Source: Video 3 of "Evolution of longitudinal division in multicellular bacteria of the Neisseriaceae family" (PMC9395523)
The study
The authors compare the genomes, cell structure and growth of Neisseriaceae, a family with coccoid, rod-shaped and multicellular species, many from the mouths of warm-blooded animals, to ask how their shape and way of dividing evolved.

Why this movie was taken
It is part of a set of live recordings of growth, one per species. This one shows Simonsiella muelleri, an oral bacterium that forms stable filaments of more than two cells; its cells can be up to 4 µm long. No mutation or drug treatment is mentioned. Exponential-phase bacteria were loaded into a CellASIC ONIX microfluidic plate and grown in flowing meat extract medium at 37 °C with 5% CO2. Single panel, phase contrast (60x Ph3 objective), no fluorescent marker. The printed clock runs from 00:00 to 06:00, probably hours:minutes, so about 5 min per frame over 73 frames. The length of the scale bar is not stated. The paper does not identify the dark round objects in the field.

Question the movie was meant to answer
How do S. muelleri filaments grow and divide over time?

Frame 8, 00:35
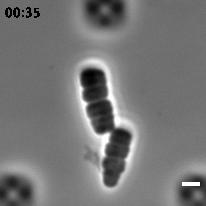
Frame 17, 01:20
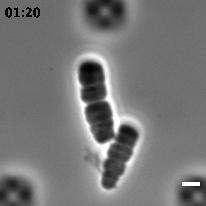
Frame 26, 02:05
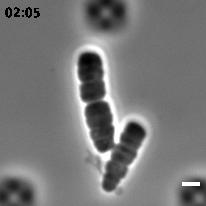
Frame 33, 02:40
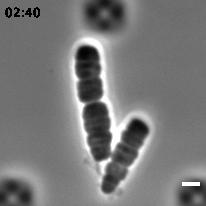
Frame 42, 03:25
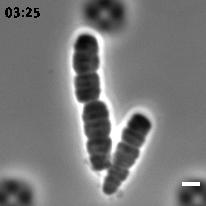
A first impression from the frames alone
Filaments appear to reproduce by nested midpoint breakage, roughly once per length doubling. Both breaks fall near the filament middle and give multicellular pieces. They begin about 3 h 20 min apart (about 00:20 and 03:40), not far from the two-and-a-half to three-hour doubling time in the notes. The chain was about as long at the first break as its faster half was at the second, to within roughly a fifth. By 06:00 both new daughters approach the first break length, and each has a deep cleft near its middle that still holds. The filament may therefore have its own division cycle, set by septum age, length or mechanical load. Only two events are seen, and the second coincides with contact with the post.

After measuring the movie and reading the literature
Mouth bacterium's filaments split at their deepest seam
In one six-hour film, a filament of the mouth bacterium Simonsiella came apart near its middle, and its faster-growing half later did the same, both times (2 of 2) at the seam that was already deepest, but the slower half, which nearly doubled in length, did not split, so the film does not show that filaments have a division cycle of their own.

Simonsiella muelleri grows as a chain of cells that divide but stay joined. In this film one chain becomes three pieces, A, B and C. What cannot be shown comes first: septum births are not filmed, there is no second S. muelleri movie, and load was not measured. There are two breaks in one lineage.

Both are real. The B/C junction (0.52 along the chain) is the deepest cleft at frame 1, already hinged by 15 degrees; the pieces then slide past each other. It was opening when recording began, so 00:20 is late. The A/B junction (0.47 of A+B) holds steady to 200 min and slips at 200-210 min. The interval is at least about 200 min, against a doubling time of 160-180 min. A+B grew 2.36-fold between onsets and broke at 135-140 px, against 110-120 px for the first. 'Once per doubling' is loose, and C nearly doubled without breaking.

In 2 of 2 breaks the deepest cleft gave way. The A/B neck narrowed from 0.81-0.84 to 0.48-0.56 of flank width by 165 min, before post contact, at three cut-offs. Late separation at the most mature junction explains this without a filament-level clock. That the deepest cleft is the oldest, or the weakest, is inference.

Several results speak against a sharp rule. The A/B neck sat near its minimum for about half an hour before slipping. A's central neck is equally narrow at 06:00 and holds. B has two similar clefts. C's middle cleft began as deep as A/B, yet held for six hours, with a bright septal line. Re-tracking by kymograph corrected my own error: that cleft moves from 0.50 to 0.73 of C, because C's tip half scarcely grows while the other half lengthens almost threefold. A younger cleft at 0.42 is now about as deep. C may be impaired, and carries debris, so it is a poor sister control. It does show that an old cleft need not stay central.

Load cannot be excluded from the second break: slip accelerates near post contact, with C below.

Alysiella lengthened about 2.7-fold without breaking (1 chain). In Conchiformibius one junction opens, but the ends are out of frame.

The paper's Supplementary Fig. 2d shows the first split and stops at 200 min; the text describes incomplete separation and septum splitting. Fragmentation theory and lysis-driven breakage are in print. Overall: the observation stands, the cycle claim does not follow from two events, and delayed separation is the likelier, ordinary account.

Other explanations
1. Mechanical load sets the moment of the J2 break (0.5; compatible with the main explanation). For: A+B becomes confined between post and C; slip starts at 200-210 min and accelerates after 230 min, near post contact. Against as sole cause: J1 opened away from posts; J2 narrowed for 165 min before contact. Slip before contact is within the halo uncertainty.

2. Filament length threshold (0.15). For: C never exceeded about 98 px and did not break; A and B (110, 113.5 px) are only reaching the first-break length. Against: breaks at 110-120 and 135-140 px; n = 2, one left-censored and one confounded.

3. Fixed time since septum formation (0.1). Against: J2 and J3 equally deep at the start (0.81-0.84 and 0.84-0.86, a check frame 1), J2 failed by 210 min, J3 held to 360 min. Weak, because equal age is assumed from depth and C is uneven.

4. C is impaired or tethered and not a fair sister (0.5). For: its tip half barely grew and carries debris. If true, C says little for or against any rule.

5. Artefact (<0.03). Against: offsets of tens of pixels over many frames against a few pixels of drift.

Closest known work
PMC9395523 (source, opened): same movie, first split in Supplementary Fig. 2d, incomplete separation and later septum splitting. Nearest. Left as new: the second split, its timing, cleft narrowing before it, and uneven growth in C moving the old cleft off centre.

PMC3203479 (opened at passages): filament length dynamics where randomly chosen cells lyse and break filaments. Same question, different mechanism; no cell is seen to lyse at the breaks here.

PMC5718564 (opened at passages): theory in which equal binary fragmentation of cell groups is often optimal. Same pattern; no data on these bacteria.

PMC7873302 and PMC10102025 (opened at passages): cable bacteria, nothing on breakage found; dolphin-mouth structures, static images of segment groups seeming to separate.

PMC5393624 (search result only): LytB hydrolase disperses S. gordonii chains.

Older Simonsiella monographs were not available; that filaments are segmented into cell groups is from memory, a lead and not checked.

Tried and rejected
My earlier claim that J3 deepened smoothly to 0.64 in step with slow growth was withdrawn: a kymograph showed the tracker had jumped to a younger cleft. 'Cleft maturity paced by local growth' is dropped with it. Simple thresholding merged touching pieces, replaced by marker-guided watershed. J2 neck after 180 min is not read as widening, as the lateral step biases it. A still-attached B/C hinge was rejected because the contact slides. C. steedae was not counted as a midpoint break. Searches on Simonsiella breakage, chain scission and Beggiatoa found no direct precedent.

